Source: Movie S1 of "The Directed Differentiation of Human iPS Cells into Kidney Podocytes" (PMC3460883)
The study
The authors take human induced pluripotent stem (iPS) cells, made by reprogramming normal human kidney mesangial cells, and treat them for about 10 days with activin A, BMP7 and retinoic acid to direct them towards podocytes, the cells of the kidney's glomerular filter. They then compare the resulting cells with cultured human podocytes in appearance, markers and function.

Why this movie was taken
It is part of a functional test using angiotensin II, a hormone to which podocytes are known to respond. The differentiated cells, in culture, were given 500 nM angiotensin II and filmed live. It is a single-panel, greyscale phase contrast time-lapse; no fluorescent marker is shown, and the black side bands are only borders. The caption gives about 24 h of filming and the methods give one image every 15 min, but the file has 133 frames, so the exact interval is unsure. No clock is printed. Scale bar 30 µm.

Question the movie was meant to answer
What, if anything, happens to the shape and condition of these cells over time after angiotensin II is added?

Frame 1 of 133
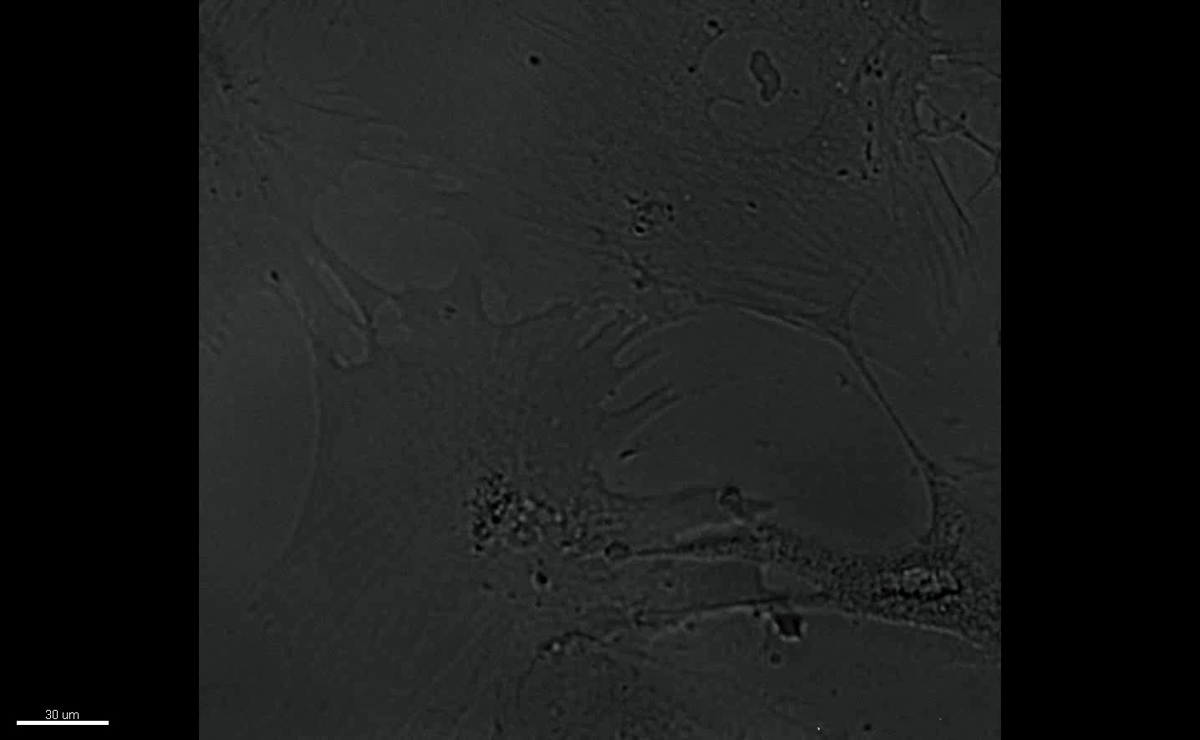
These podocyte-like cells, derived from human iPS cells, are widely spread and firmly attached, so they begin with plenty of shape to lose. In the kidney, podocytes wrap the glomerular capillaries with actin-supported foot processes, and adhesions to the basement membrane hold them against filtration pressure. In culture they flatten, and the same balance between actomyosin tension and adhesion sets their outline.

Angiotensin II probes that balance. In other podocyte work, it acts largely through the AT1 receptor to raise calcium, engage Rho-family signalling and oxidant production, and rearrange actin. If these cells carry working receptors, they might contract or retract, but no pathway is reported directly here.

At this point the large cells are thin enough to give little phase contrast. Fine parallel striations, probably stress fibres, cross the upper cell, which has a rounded nucleus with a prominent, irregular nucleolus. Smooth concave edges bordering cell-free gaps suggest tension between anchored points, and the central cell extends finger-like projections into one gap. Its granule cluster is probably perinuclear vesicles or lysosomes. The neighbour at lower right is narrower, denser and more granular, with long processes, so the culture is already heterogeneous. Without a pre-hormone frame, none of this can be attributed to angiotensin II.

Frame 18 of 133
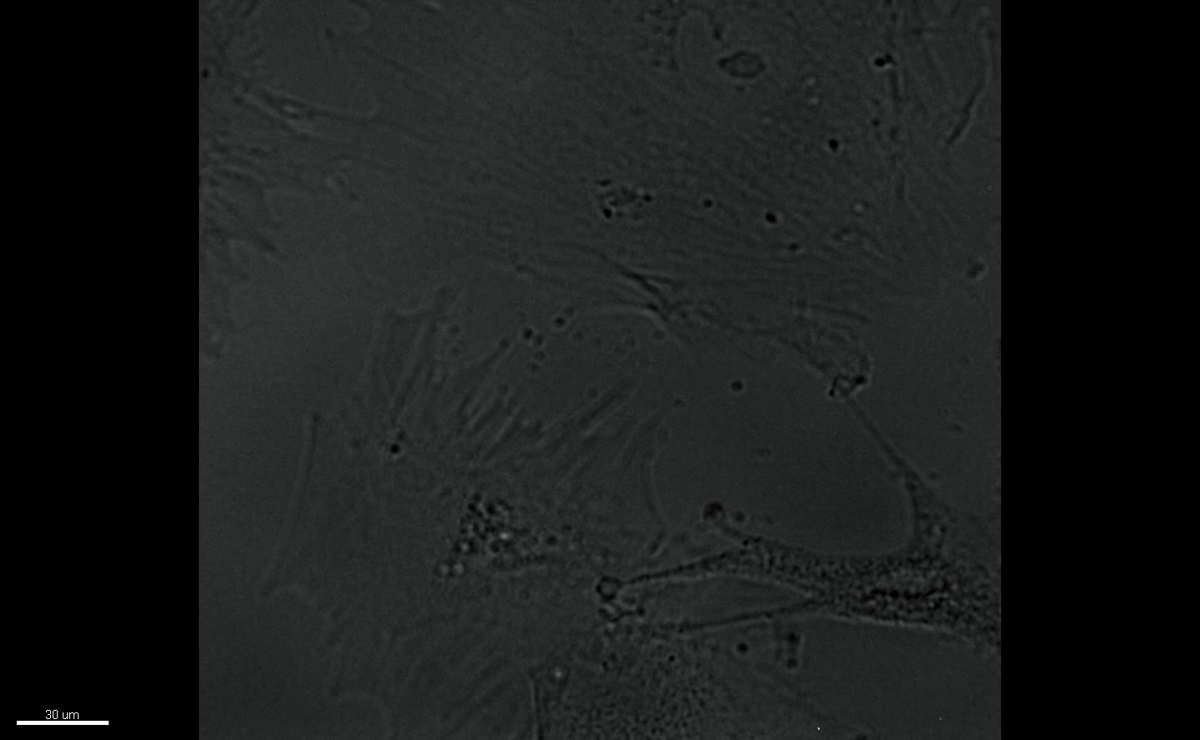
The central cell is redistributing its adhesions rather than collapsing, losing hold on some sides while gaining ground on another. Its bridges to the upper-left neighbour part, leaving a ragged, pulled-in margin, and its thin sheet beside the dense cell withdraws. Meanwhile the finger-like projections become ribs within a broader lamella, whose smooth front has advanced into the gap. Actin polymerisation and new adhesions probably drive that front while actomyosin pulls weaker contacts loose.

The dense cell holds its position, but the webbing between its processes recedes, leaving a sharper fork with bulbous tips; these processes resist tension better than the sheet around them. Its tether to the upper cell persists, though a knotted, vesicle-like cluster has just appeared at the far end, perhaps where that cell's margin is giving way.

Over these roughly 3–4 h, angiotensin II could be biasing tension, but ordinary migration would look similar. The upper cell stays spread and striated, so there is no general contraction yet.

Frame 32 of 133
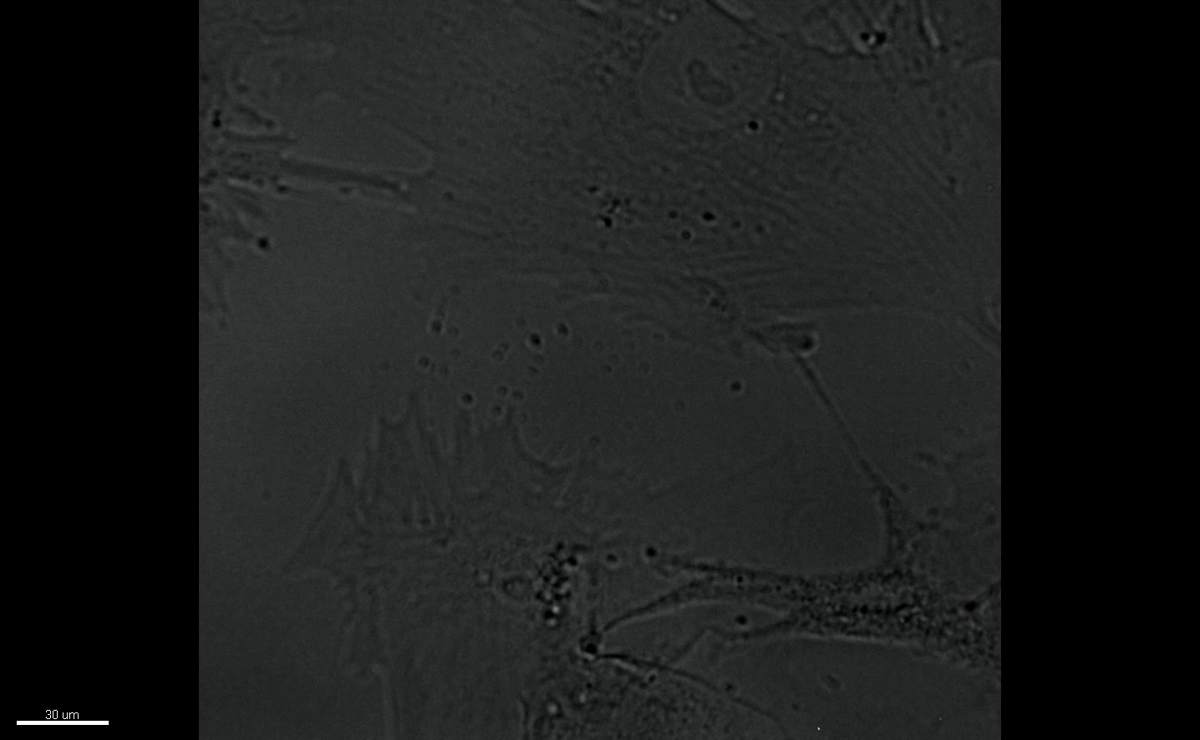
The central cell is pulling in its upper margin and shifting its body toward the dense cell, which looks more like polarised retraction than even shrinkage. Its far edge withdraws into tapered points, probably the last adhesions resisting actomyosin pull, and granules left on the bared ground are plausibly shed membrane or debris. The perinuclear granules gather and move roughly 25 µm the same way. The smooth lamellar front noted earlier did not hold in that form; faint lines in the gap hint that a very thin sheet may persist.

The upper cell stays spread and striated, but a clear gap now separates part of its edge from the fibrous upper-left neighbour, whose margin has drawn into thicker bundles.

The dense cell's tether holds, and the cluster at its far end changed repeatedly without detachment, so it did not signal a failing margin. Its lower prong shortens. Its long, bulb-tipped process ends where a further spread, granular cell rises from below, and that cell's border sharpens into a dark line running from the tip, so the anchor there is probably at least partly to another cell.

Over roughly 2.5–3.5 h, this uneven retraction fits angiotensin-biased contractility, but also ordinary migration.

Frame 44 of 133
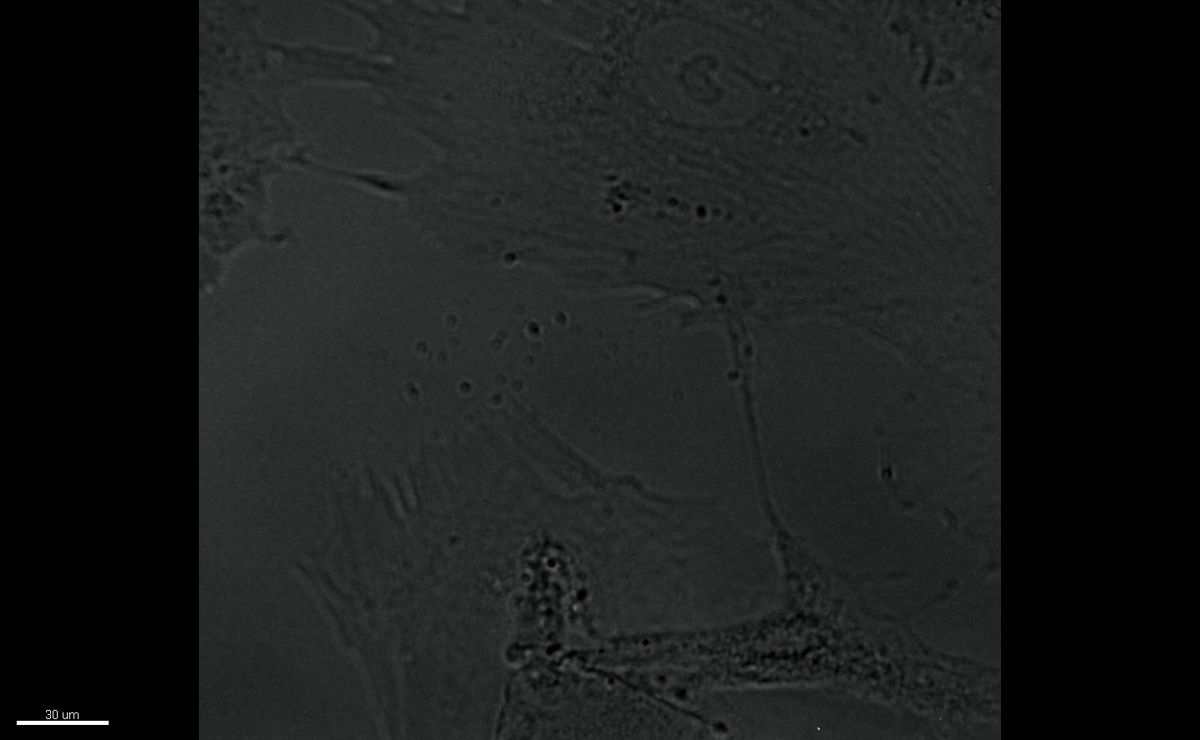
The dense cell is now moving as a whole toward the central cell, pulling its body up along its anchored processes. Its body and the tether's base shift by roughly 30 µm in 2–3 h, while granules on the bare ground keep their sideways positions, so this is not stage drift. The forked prongs close into one thick arm, the upper tip curling back as it shortens. This probably reflects firm attachment ahead, actomyosin traction and release of adhesions behind. The tether swings upright without breaking, so its upper attachment has shifted too.

The central cell's retraction partly reverses: a thin sheet spreads between it and the dense cell, bounded by a smooth concave edge, while its perinuclear granules pack into a column.

At upper left, a granular cell body comes into view as its bridge to the upper cell thins to a tapered strand. The upper cell remains spread and striated. Loss and regrowth side by side favour motile remodelling over uniform contraction, though angiotensin II could still be influencing it.

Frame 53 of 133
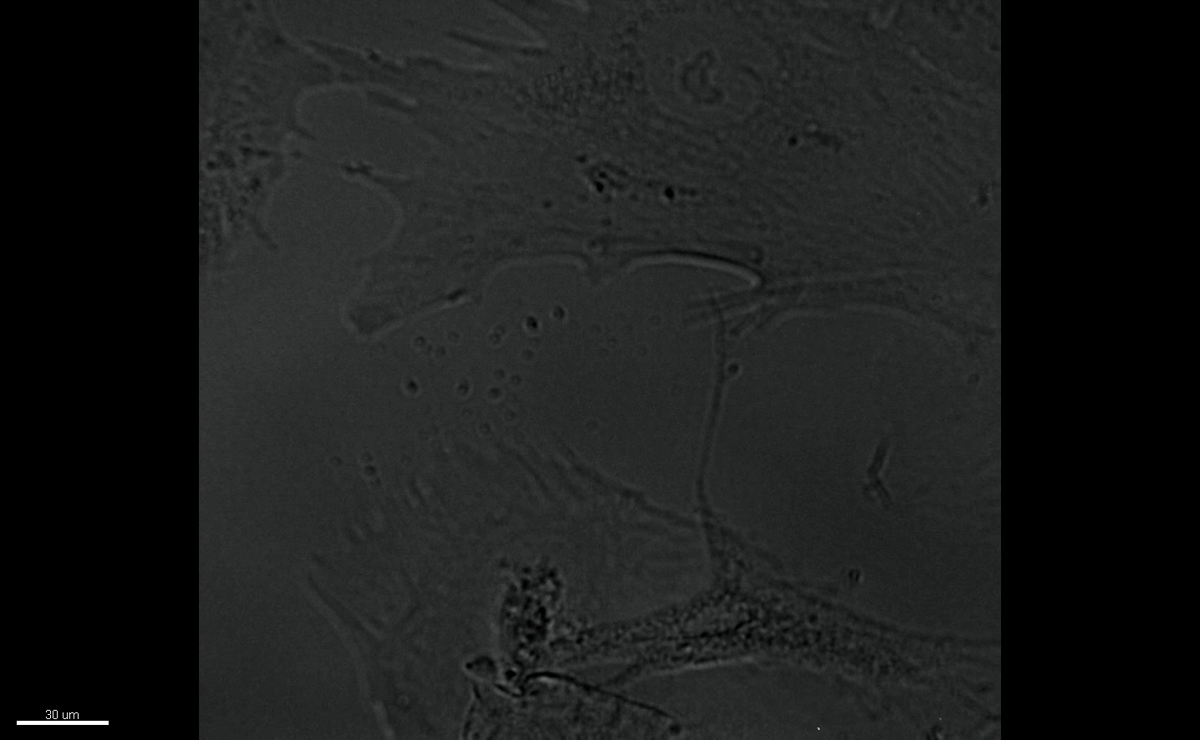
The upper cell now joins in the remodelling, retracting one stretch of its margin while pushing out another. Beside the tether, its lower edge pulls into smooth arcs with a thickened, phase-bright rim, as expected when contractile cortex bows inward between firm adhesions. Toward the granular neighbour, a ruffling protrusion appears, folds back on itself, then flattens into a broad lobe tens of micrometres into the gap. Actin polymerisation probably drives this, with spreading succeeding once new adhesions hold. The tapered strand to that neighbour breaks into beads, leaving a concave edge.

The dense cell advances another 25 µm or so over 1.5–2.5 h. Its tether pivots about a nearly fixed upper end, so this time the base does most of the moving. The central cell's sheet reaches that base and appears to overlap it, while its upper point retreats and its granules compact.

The upper cell keeps its striations and rounded nucleus. Tension is redistributing locally without collapse, so an angiotensin effect remains possible but unproven.

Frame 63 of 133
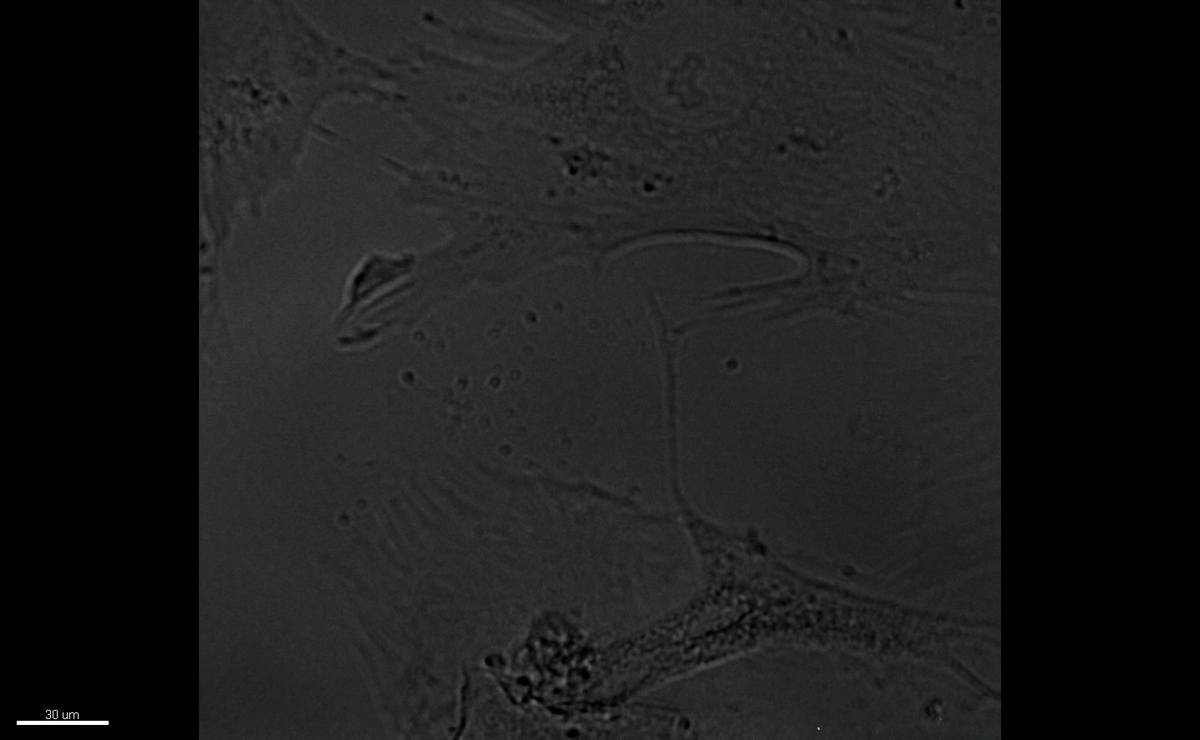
The upper cell is shifting load between attachments: its lower margin bows inward in one place while its lobe keeps probing the gap. The smooth phase-bright arc widens and deepens, separating more of the edge from the fibrous bundle below, as expected if cortical tension peels a thin sheet from weak adhesions while the bundle's anchors hold. The lobe folds, flattens, thins, then ruffles up again as a larger fold, suggesting that its new adhesions are not holding reliably.

The dense cell's body nearly stops advancing. Its tether's upper end now slides about 20 µm sideways while granules on bare ground stay put, so the end noted earlier as fixed was only temporarily so. A side strand still links it to the bundle.

The central cell's sheet remains spread, but its granule column rounds into a vesicle-filled ball, perhaps through inward transport or local contraction; stress is possible but unproven. At upper left, the granular neighbour spreads and briefly re-forms a thin strand to the upper cell. Remodelling remains local, without general retraction about halfway through.

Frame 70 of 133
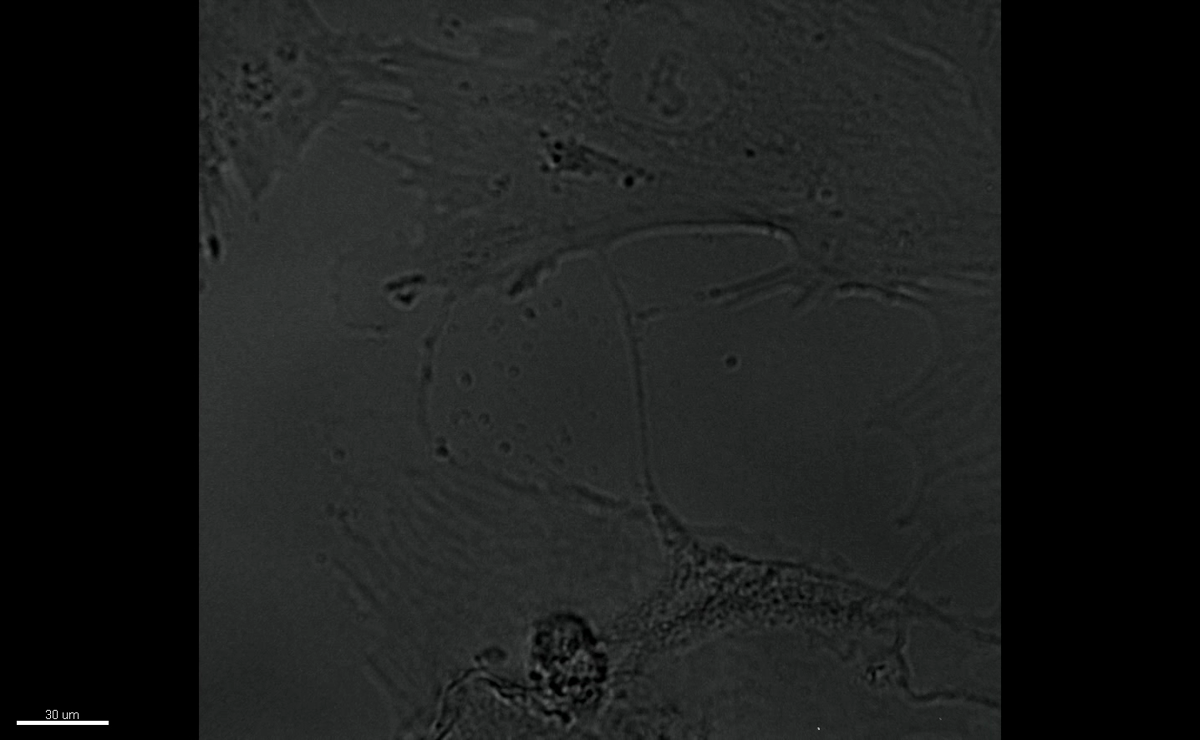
The upper cell converts its unstable lobe into a new bridge to the central cell. The folded ruffle narrows, then opens into several pointed protrusions, one extending across the granule-strewn gap. It meets the central cell's upper corner, which briefly ruffles, and thins into a bowed strand. Actin-driven probing probably made the contact, and its survival under tension suggests at least temporary adhesion.

The dense cell's tether stays intact as its upper end slides about 15 µm farther and meets the upper cell's arched margin; its base follows by roughly 10 µm while a granule on bare ground stays put. Short-lived ruffles flicker along the dense cell's upper edge, and a trailing process becomes a crooked thread, probably a retraction remnant.

The granule-filled ball becomes rounder and more sharply bounded, so local contraction or stress remains possible; without a viability marker, death cannot be inferred. The upper cell keeps its striations and nucleus, so 1–2 h more brings new connections rather than general retraction.

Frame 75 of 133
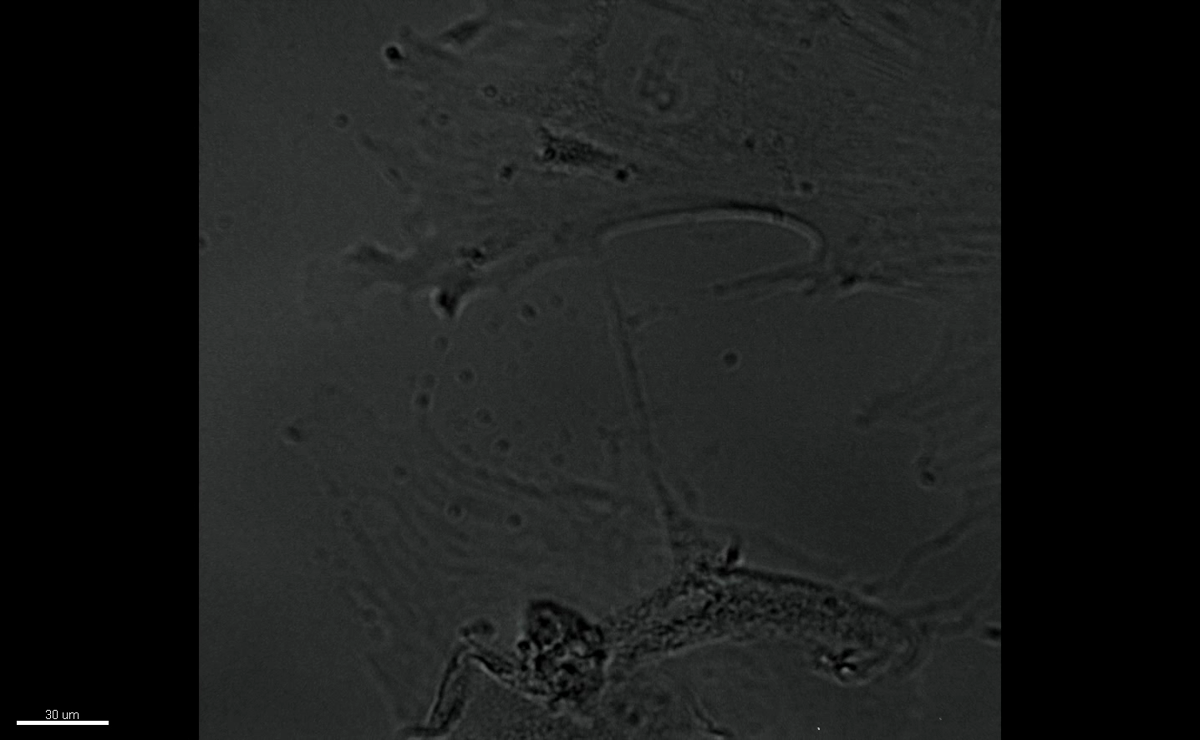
The granular upper-left neighbour abruptly loses its place beside the upper cell. It is still spread with pointed margins one frame before the current one, then absent, leaving knotted ends along the upper cell's border. Granules on bare ground keep their positions, so a field shift does not explain it. Sudden adhesion failure with detachment or recoil is plausible; no viability marker separates this from death, and focus softens slightly.

The new bridge to the central cell failed early, thinning into stationary beads, so that adhesion was only temporary. The upper cell answers with large folding ruffles and a short-lived lobe toward the broken link. The central cell's corner relaxes into a smooth arc, and granules there travel some 25 µm inward, probably on rearward actin flow.

The dense cell draws in its trailing thread, leaving a rounded, ruffling rear, while its tether holds. The granule ball becomes irregular again, so its rounding was not progressive. Local loss is now more severe, but angiotensin II remains only a possible cause.

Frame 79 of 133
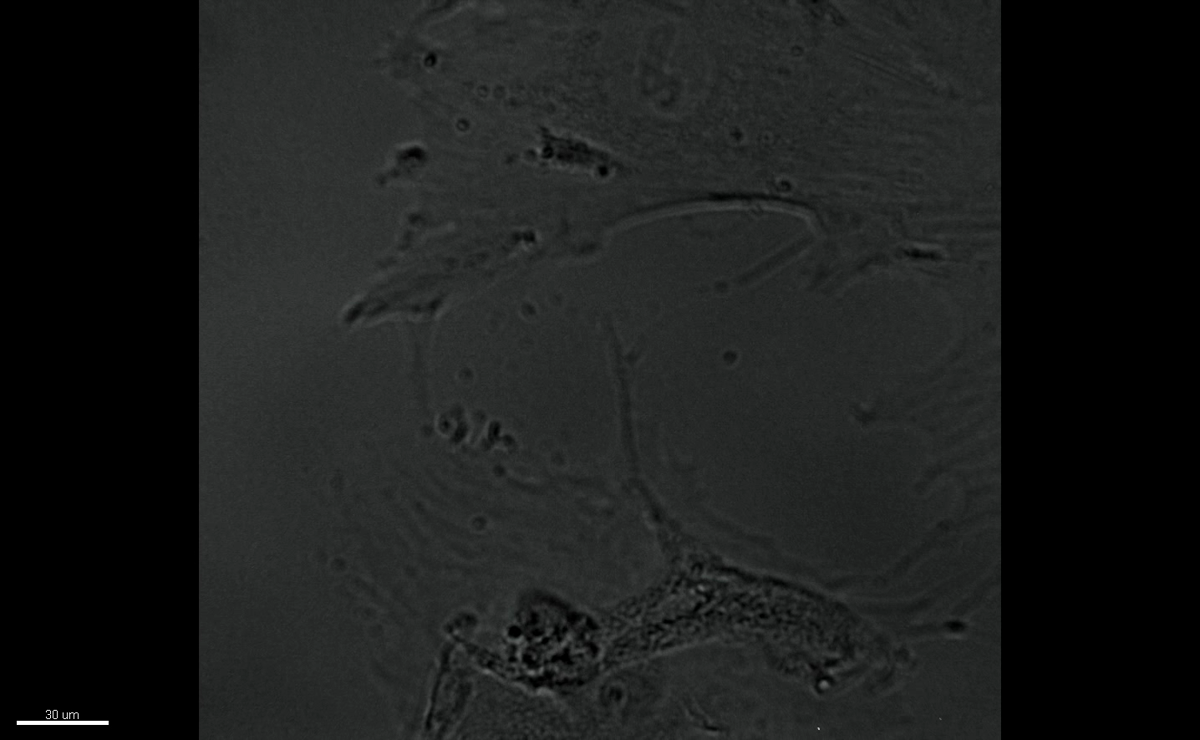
The upper cell keeps probing across the gap and probably regains a link to the central cell. Its far corner opens into a rounded lobe, folds into a dense knob, then flattens into a wedge whose pointed end stretches outward. A thin strand now runs from this wedge to the central cell's corner, where a ruffle rises, vanishes and returns as a larger row of folds farther along the margin. Actin-driven protrusion on both sides probably supports the link. A faint remnant of the earlier bridge may have survived, so its failure may have been less complete than I said.

The dense cell's tether meanwhile comes away from the upper cell's arch and draws back: its tip ends about 20 µm short, its small side branch slides some 10–13 µm toward the dense cell while a granule on bare ground stays put, and a kink forms near its base. A freed elastic strand should snap back faster than this, so residual adhesion along its length probably slows the retraction.

The lost neighbour does not return in about an hour. The upper cell's nucleus and spread body persist, so exchange of contacts, rather than general contraction, continues.

